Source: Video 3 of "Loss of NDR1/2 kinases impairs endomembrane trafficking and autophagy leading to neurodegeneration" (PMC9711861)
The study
The authors remove the related kinases NDR1 and NDR2 from mouse neurons, or knock them down in cultured rat neurons, and examine endocytosis, membrane trafficking and autophagy. ATG9A is a transmembrane autophagy protein that cycles between membrane compartments.

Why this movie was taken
It is the control for live imaging of ATG9A in axons. A cultured rat hippocampal neuron was transfected with GFP-ATG9A (green) at 5 days in vitro, infected about 4 h later with lentivirus carrying a scramble (non-targeting) shRNA, and filmed at 11 days in vitro. A companion movie shows neurons with NDR1 and NDR2 shRNAs. Single panel, one colour; spinning disk confocal, 100x oil objective, 37°C. Axons were imaged within 200 µm of the cell body; which end of the frame faces the cell body is not stated. One frame every 500 ms for 2 min. No scale bar or clock; the paper gives 0.11 µm per pixel for its analysis, so the frame is about 42 µm wide if the file was not resized.

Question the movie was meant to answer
How does GFP-ATG9A signal behave over time along the axon of a control neuron: does it move, and if so, how much and in which direction?

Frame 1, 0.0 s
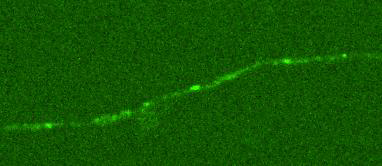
This is a stretch of axon from a hippocampal neuron, where GFP reports ATG9A, a multi-spanning lipid scramblase that sits in membranes and helps young autophagosomes grow. Other work shows that ATG9A leaves the trans-Golgi network in small vesicles, that kinesins carry these outward along the axon's microtubules while dynein brings membrane back, and that at presynaptic sites the protein is exocytosed and retrieved by endocytosis. The local supply of ATG9A therefore depends on both transport and membrane recycling, the processes the study tests by removing NDR1/2. This scramble-shRNA neuron sets the normal baseline.

At the start, ATG9A is unevenly distributed: a few bright puncta, the strongest near the middle of the segment, stand out from dimmer signal that runs along most of the axon, with fainter gaps. ATG9 vesicles are typically only tens of nanometres across, so the elongated bright spots probably hold clustered vesicles or larger endosomal or presynaptic membranes, while the dim stretches may be unresolved vesicles or plasma-membrane protein. The faint patch beside the axon could be a neighbouring or out-of-focus process. A single frame cannot separate moving carriers from parked ones, and because the soma's side is unknown, later movement cannot be called anterograde or retrograde.

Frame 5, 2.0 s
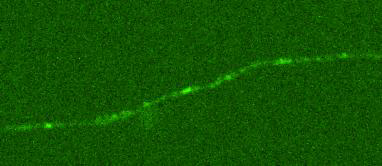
ATG9A-bearing membrane is already moving in this control axon, although most of the larger clusters stay parked. The brightest cluster slides about 0.9 µm along the axon toward the faint patch beside it. It covers most of that in the first second and slows after that, while the puncta near the two ends of the segment hold their places. Movement one way in successive frames, with neighbours fixed, argues against drift of the whole axon. An average just under 0.5 µm/s fits a motor-driven run along microtubules, though with the soma's side unknown it could be kinesin or dynein. The slowing may reflect opposing motors or tethering.

Dimmer signal trails the moving cluster, perhaps smaller vesicles left behind or a stretched membrane. The neighbouring dim stretch breaks into more distinct patches, so at least part of it is probably mobile vesicles rather than uniform plasma-membrane protein. Beyond the punctum on the far side of the faint patch, dim ATG9A signal shifts about 1.5 µm the same way, probably a smaller carrier. Another cluster only lengthens slightly in the same direction, too little to call a run.

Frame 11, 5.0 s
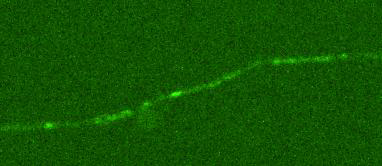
The main ATG9A carrier moves in a stop-and-go pattern, pausing for about a second and then resuming its run in the same direction. It advances about 1.3 µm over this interval, with roughly half of that in a single step between 3.5 and 4.0 s, briefly above 1 µm/s, before slowing again. That speed fits microtubule motors. Returning to the same direction suggests one motor type is winning, with pauses probably caused by opposing motors, tethering or obstacles.

The cluster beyond the axon's bend, earlier too small a shift to call a run, resolves into a compact spot that creeps about 0.7 µm the same way, leaving dimmer patches behind. ATG9A signal also rises between it and the next punctum, so vesicles may have separated from the cluster or arrived from farther along; the frames cannot tell which. The puncta at the faint patch and near both ends stay parked, so mobile and anchored ATG9A pools coexist within a few micrometres.

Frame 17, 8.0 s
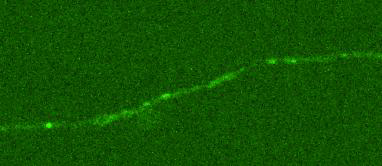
The main ATG9A carrier keeps the same heading but shifts between slow and faster travel. It creeps only about 0.4 µm in the first two seconds, then covers about 0.7 µm in the last one, closing to roughly 2 µm from the parked punctum at the faint patch. This supports a motor-driven cargo whose progress is intermittently held back, by opposing motors, tethering or crowding, though the frames cannot say which.

The compact spot beyond the bend also continues the same way at about 0.2 µm/s, still a creep. Behind it, a second spot emerges from the diffuse streak while signal farther along weakens, suggesting that dispersed vesicles are gathering or that a cluster is coming better into focus. Elsewhere, dim ATG9A signal fills the gap before the faint patch's punctum, probably as small vesicles redistribute. The puncta at that patch and near both ends remain parked, so net movement still belongs to a minority of clusters, in one shared direction.

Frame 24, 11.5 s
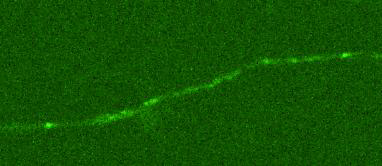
Mobile ATG9A membrane is now reaching parked clusters at two places. The main carrier keeps its heading, covering about 0.9 µm in the first two seconds. It then slows to roughly 0.3 µm/s and ends alongside the stationary punctum at the faint patch, where the two form one elongated body. Docking or joining a shared compartment would explain this, but at diffraction-limited resolution two adjacent carriers look the same, so fusion is not shown.

Near the far end beyond the bend, a new spot appears by 10.5 s and travels about 1.2 µm in one second toward a parked punctum. The two become a single brighter spot and leave dimmer axon behind, consistent with motor-driven delivery. The compact spot nearest the bend also advances about 0.7 µm, while the one behind it stays put, so they are separable clusters. All clear runs still share one direction, and the parked puncta may be sites where ATG9A is held, perhaps presynaptic.

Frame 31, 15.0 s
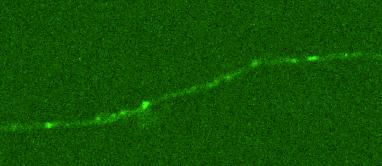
Parked sites in this axon can let ATG9A carriers go as well as take them in. Near the far end beyond the bend, a bright carrier leaves the parked punctum in the shared direction. It covers about 2.7 µm by 13.0 s, nearly 2 µm/s and well within the range of microtubule motors, then slows to under 0.5 µm/s about 2 µm short of the next parked spot. A dimmer punctum stays at the original site, so the joining I read as delivery was brief: the carrier probably passed through, or the site exchanged membrane with it.

At the faint patch, the main carrier and parked punctum instead condense into one compact spot within about a second and then barely move. Capture or tethering is likely, but fusion remains unproven. The compact spot near the bend creeps about 1 µm to reach it, while the punctum at the opposite end holds still. Every clear run still shares one direction, kinesin- or dynein-driven alike possible.

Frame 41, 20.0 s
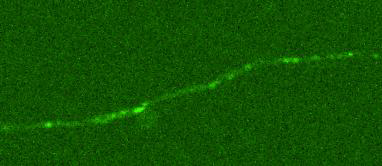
The ATG9A cluster held at the faint patch is partly released, so its capture was a pause, not an endpoint. The spot stays compact until about 17.5 s, stretches along the axon by 19.0 s, and by 20.0 s its brightest part lies roughly 1 µm farther on in the shared direction. A dimmer remnant stays behind, as at the far-end site earlier. A motor probably pulled a carrier free of a tether, though stretching could mean either one compartment being drawn out or two carriers separating; either way, the condensation I described need not have been fusion.

Beyond the bend, the carrier that had slowed speeds up, covering about 1.2 µm between 16.5 and 17.5 s. It meets the next parked spot, stalls, and by 20.0 s the pair has become a two-lobed body extending onward. The spot at the bend resumes its creep after a rest, while the punctum near the opposite end stays fixed. Repeated stops at local sites followed by onward movement suggest temporary retention during one-way transport.

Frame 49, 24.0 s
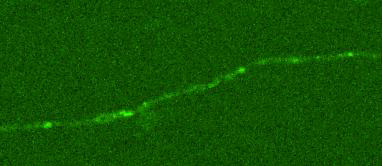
The ATG9A cluster at the faint patch now releases its carrier completely, after a hold of about 2.5 s. The carrier stays connected by signal to the dimmer punctum behind it until about 22.5 s, then moves on in the shared direction. It advances about 0.7 µm by 23.5 s and a similar distance in the last half second, leaving a gap while the punctum stays put. That punctum is about as bright as before the carrier arrived, so it is most simply the original parked membrane, and the two were adjacent rather than fused; a small exchange cannot be excluded. The acceleration after a stall fits motors overcoming a tether.

Beyond the bend, the two-lobed body separates the same way: its leading lobe runs off at about 1 µm/s while the other stays at the parked site. The carrier covers roughly 2.5 µm by 22.5 s, then slows and dims as it nears the bend, perhaps spreading or leaving focus. The spot at the bend keeps creeping at about 0.2 µm/s, and the puncta near both ends stay fixed. Parked sites thus keep their own ATG9A while letting carriers pass.

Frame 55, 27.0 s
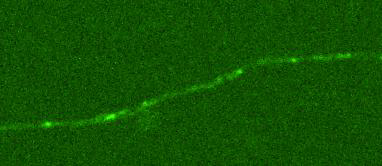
The main ATG9A carrier, now free of the faint-patch site, makes a sustained run in the shared direction while the punctum there stays put. It advances about 1.6 µm in 3 s, averaging just over 0.5 µm/s, and makes no long stop. Release without recapture suggests the earlier hold was tied to that place rather than to a failing motor, though motors on the cargo could also have changed.

The carrier's path takes it along the row of parked patches between the faint patch and the punctum near the opposite end, which has been there since the start. Those patches line up behind it like a tail but hold the positions they had before it came. ATG9A membrane can therefore travel past anchored ATG9A in the same thin axon without visibly sweeping it along.

Beyond the bend, the signal that dimmed there makes no clear progress, and the spot at the bend nearly stalls, moving only about 0.3 µm. The far-end punctum stretches in the shared direction from about 26 s, perhaps a dim carrier starting to leave. Pausing and running therefore appear to be governed locally, cluster by cluster.

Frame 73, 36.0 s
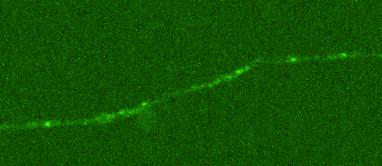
The main ATG9A carrier completes its run to the parked punctum near the opposite end of the segment, then goes straight through. It covers almost 7 µm in about 7.5 s, averaging 0.9 µm/s, with a slower stretch near 31 s. By 34.5 s the two form a single brighter spot. Within half a second a dimmer spot emerges on the far side, and by 36.0 s it lies nearly 2 µm beyond, still travelling at about 1 µm/s, while the punctum stays. This crossing lasts about a second, far shorter than the hold at the faint patch, so parked sites do not retain every arrival.

The row of patches that the carrier left behind remains where it was before, so it is a separate parked pool rather than vesicles shed by the carrier.

The spot near the bend makes no net progress. ATG9A signal lingering at the bend until 33.0 s then moves about 1.5 µm in the shared direction and closes on it, another halted pool resuming motion. It is probably, though not certainly, the carrier that dimmed there earlier. A dim carrier also leaves the far-end punctum and moves about 4 µm in the shared direction by 30 s.

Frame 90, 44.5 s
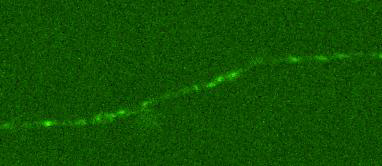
The main ATG9A carrier continues past the punctum near the opposite end, so that site was only a waypoint. Its dimmer spot keeps moving in the shared direction and reaches a place about 4.5 µm beyond the punctum by 38.5 s, at about 1 µm/s. It then pauses at the edge of the view and fades after about 40.5 s. The punctum itself stays put.

Beyond the bend, the far-end site releases another carrier. It edges forward by 43.0 s, then covers about 1.7 µm in 1.5 s, leaving dimmer ATG9A signal behind. Repeated departures suggest a reservoir that parcels out membrane or is resupplied from farther along.

The pool arriving from the bend merges with the spot there by 37.5 s, and the combined body creeps about 0.8 µm by 42.5 s. A carrier then separates from its leading side and lies roughly 1.5 µm ahead by 44.5 s, while the body stays. A merged body giving out a carrier within seconds again looks like temporary holding, though clusters lying side by side would look the same. The row of parked patches beyond the faint patch makes no progress.

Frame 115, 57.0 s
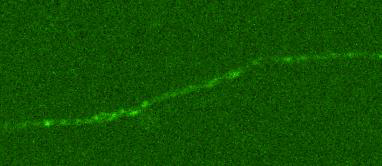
A second ATG9A carrier now takes the same route as the first, so this path is shared rather than particular to one cluster. It is the carrier that separated from the stalled body near the bend. From 46.5 to 55.0 s it covers about 8 µm at roughly 1 µm/s, slowing only modestly around 50 s, which fits a processive motor. At the faint patch it briefly overlaps the parked punctum, yet by 57.0 s it sits about 1.6 µm beyond while the punctum remains. That passage is quicker than the first carrier's hold, so retention there varies.

A third cluster follows at about 1 µm/s from 53.0 to 55.0 s, then blurs into diffuse signal, perhaps as its vesicles spread out. A dimmer signal runs ahead of the second carrier between 47.0 and 50.5 s, so smaller carriers probably share the track. The stalled body stays fixed behind them.

The far-end carrier reaches the next parked spot by about 46.5 s. That site dims after 48.5 s, but signal at the bend shows no lasting rise and no carrier can be followed leaving, so whether the membrane passes on is unclear. The puncta near both ends hold still.

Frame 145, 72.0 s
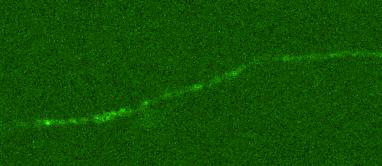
The second ATG9A carrier pauses among the parked patches beyond the faint patch, then resumes its run toward the opposite end. It joins the row by about 59.5 s, brightening a cluster roughly 4 µm beyond the faint-patch punctum, and is held there for about 7 s. From 66.5 s a spot leaves the row in the shared direction and covers about 4.5 µm by 72.0 s, around 0.8 µm/s, nearing the opposite-end punctum. The spot that leaves is probably the same carrier, although membrane swapped inside the crowded row would look alike.

The row itself, a beaded stretch about 4 µm long, keeps its earlier place and loses its extra brightness only at the cluster the carrier left. It therefore acts as another stopping place, like the faint patch, with a longer hold this time. Dimmer signal also gathers just short of the opposite-end punctum after about 66 s, perhaps smaller vesicles ahead of the carrier.

Nearer the bend, a cluster moves out about 2 µm between 56.5 and 58.5 s and ATG9A then settles about 4 µm ahead of the stalled body, only jittering afterward. The body and the faint-patch punctum stay put.

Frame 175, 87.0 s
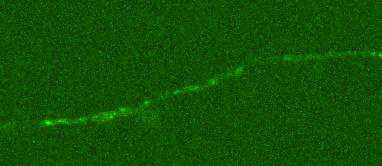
ATG9A membrane in this control axon also travels against the shared direction. Between 78.0 and 83.5 s a dim carrier moves from just ahead of the beaded stretch, across it, and back to the faint-patch punctum, which briefly brightens. It covers nearly 8 µm at about 1.4 µm/s. It is hard to see over the bright patches, so I count it as probable. Axonal microtubules are uniformly polarized, with kinesin moving outward and dynein moving toward the soma (PMC13419745), so opposite runs suggest that both motor types carry ATG9A here.

The second carrier finishes its run by 73.0 s and stops about 1.6 µm short of the opposite-end punctum. It holds there to the end of this interval, so it waits outside that site rather than joining it. The beaded stretch shifts its bright points but keeps its place and length, and the dim carrier crosses it without visibly disturbing it, which suggests anchored membrane beside a usable track.

Near the bend, a spot leaves the stalled body in the shared direction from about 82.5 s. It creeps about 1.7 µm by 87.0 s, near 0.4 µm/s, while the body remains.

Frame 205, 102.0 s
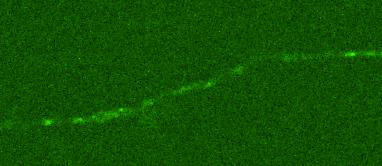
The waiting ATG9A cluster joins the opposite-end punctum, and carriers then leave it in both directions. The cluster closes the last 1.5 µm by about 93 s. From 94.0 s a spot heads back toward the beaded stretch, crosses it and passes the faint-patch punctum near 102 s. It covers about 11 µm at close to 1.4 µm/s, a clear run against the shared direction. From 96.5 s a dimmer spot leaves the other side of the punctum and moves about 3 µm onward in the shared direction by 99.0 s, over 1 µm/s. Because microtubules in axons share one polarity, the pair is best explained by kinesin and dynein each taking some membrane, although reversal of a waiting carrier and passage of another would look similar.

At the far end beyond the bend, a bright carrier comes in from beyond the view at 99.5 s and covers over 3 µm by 102.0 s in the shared direction. A second follows about 1.5 s behind, so membrane is being resupplied from farther along.

The beaded stretch stays in place, with a small cluster distinct at its leading end. Near the bend, the advanced spot shifts about 1 µm forward and back without net progress.

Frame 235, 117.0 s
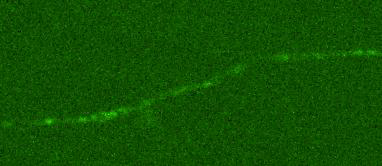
ATG9A carriers now approach the bend from both sides, so this control axon transports the protein both ways at once. The carrier heading against the shared direction dims for about 1.5 s after passing the faint patch. A spot in line with its path and speed then reappears about 3 µm on and reaches roughly 2 µm short of the stalled body by 108.0 s. Near 109 s the body brightens slightly, so the carrier probably stops or passes there, but it cannot be followed farther. Counting both visible parts, this run covers nearly 19 µm, too long and steady for diffusion.

Beyond the bend, two carriers follow each other in the shared direction. The first moves on quickly until about 103.5 s, slows, and then advances at about 0.7 µm/s from 107.0 s to the next parked spot, from which it cannot be separated by 112.0 s. The second covers about 4 µm by 105.0 s and blurs there. ATG9A is probably retained at these places at least briefly, and signal gathers again into spots behind them.

The stalled body, the beaded stretch and the opposite-end punctum only fluctuate in place. Their modest dimming may be photobleaching rather than loss of ATG9A.

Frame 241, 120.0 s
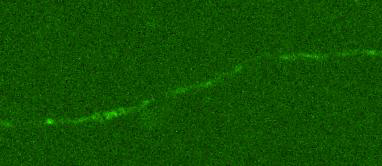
ATG9A is redistributing at the far end beyond the bend, probably by another run in the shared direction. The spot nearer the bend there fades into a streak by 118.0 s, and by 119.0 s small clusters line the last few micrometres before the next parked spot. The front advances about 5 µm in 2–2.5 s, near 2 µm/s, but it is dim and crosses other clusters, so local regrouping could contribute. By 120.0 s the clusters blur into a brighter streak that nearly meets the parked spot.

The body at the bend, the beaded stretch, the faint-patch punctum and the opposite-end punctum stay where they were, so retention outlasts the movie there. Over two minutes, this control axon moved ATG9A in bursts, mostly at 0.5–2 µm/s, between and past sites that hold membrane for less than a second to more than 10 s. Most runs went one way, but a clear long run and a probable shorter one went the other way. That is bidirectional motor transport with local holding, perhaps at synapses or endosomes. Kinesin and dynein are both likely to act, but neither can be assigned to a direction without knowing the soma's side.

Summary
This control axon carries GFP-ATG9A in motor-like bursts, in both directions, past sites where much of the protein stays parked. One main carrier ran stop-and-go from 0 s, joined the parked punctum at the faint patch near 11.5 s and pulled free by about 23 s. That punctum was then about as bright as before. The carrier covered almost 7 µm by 34.5 s, crossed the opposite-end punctum in about a second and reached the edge of the view by 38.5 s.

A second carrier separated from the body near the bend, ran about 8 µm between 46.5 and 55 s and paused about 7 s among patches beyond the faint patch. A carrier that is probably the same one then ran on from 66.5 to 73 s and waited until about 93 s beside the opposite-end punctum. From 94 s a carrier left there the other way and ran nearly 19 µm toward the bend by 108 s, with a brief dim gap. Two more carriers entered from the far end between about 99.5 and 101 s. The parked sites, including a beaded stretch present throughout, may be presynapses or endosomes. Motors and tethers would explain the pattern, but neither was labelled, and merging spots need not have fused.

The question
GFP-ATG9A clearly moves, but only a minority of clusters do so at any time. They run at about 0.5–2 µm/s over about 1 to 19 µm, with pauses from under a second to about 20 s. Much of the signal stays near fixed puncta. Movement is bidirectional but biased: nearly all bright runs go from the far end beyond the bend toward the opposite end, while one clear run (94–108 s) and one dimmer, probable run (78–83.5 s) go back. Frames at 20–38, 46.5–55, 66.5–73 and 94–108 s show this best. Which direction is anterograde is unknown, because the soma's side is not stated. Dim or crossing vesicles could be missed. In the companion knockdown movie most bright puncta stay put and few short runs stand out, but one axon each cannot establish what NDR1/2 do.

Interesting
1. Parked sites stop some carriers and let others through: about 10 s at the faint patch for the first carrier, about a second or less for the second. The faint-patch punctum keeps its brightness, so large transfer of membrane is unlikely. I am fairly sure of the stopping, but unsure of site identity or small exchange. Co-imaging synaptophysin and an endosome marker, and photoactivating ATG9A on arriving carriers, would test this.

2. A beaded stretch about 4 µm long keeps its place from the first frame to the last while carriers cross it both ways. It hardly dims while the axon as a whole loses about 30% of its signal, so it may gain ATG9A as other regions bleach or export it. It could be a confined vesicle pool, perhaps where autophagosomes form, but that is a guess. Co-imaging LC3 with synapsin, and FRAP of the stretch, would separate these ideas and measure exchange.

3. The opposite-end punctum sends ATG9A both ways within a few seconds (94–99 s), soon after a waiting cluster joins it. It could be a sorting point where kinesin and dynein take different carriers, or two carriers could simply have crossed there. The two departures are visible, but the cause is open. Kymographs from many axons with known soma position, plus acute kinesin or dynein inhibition, would test it.

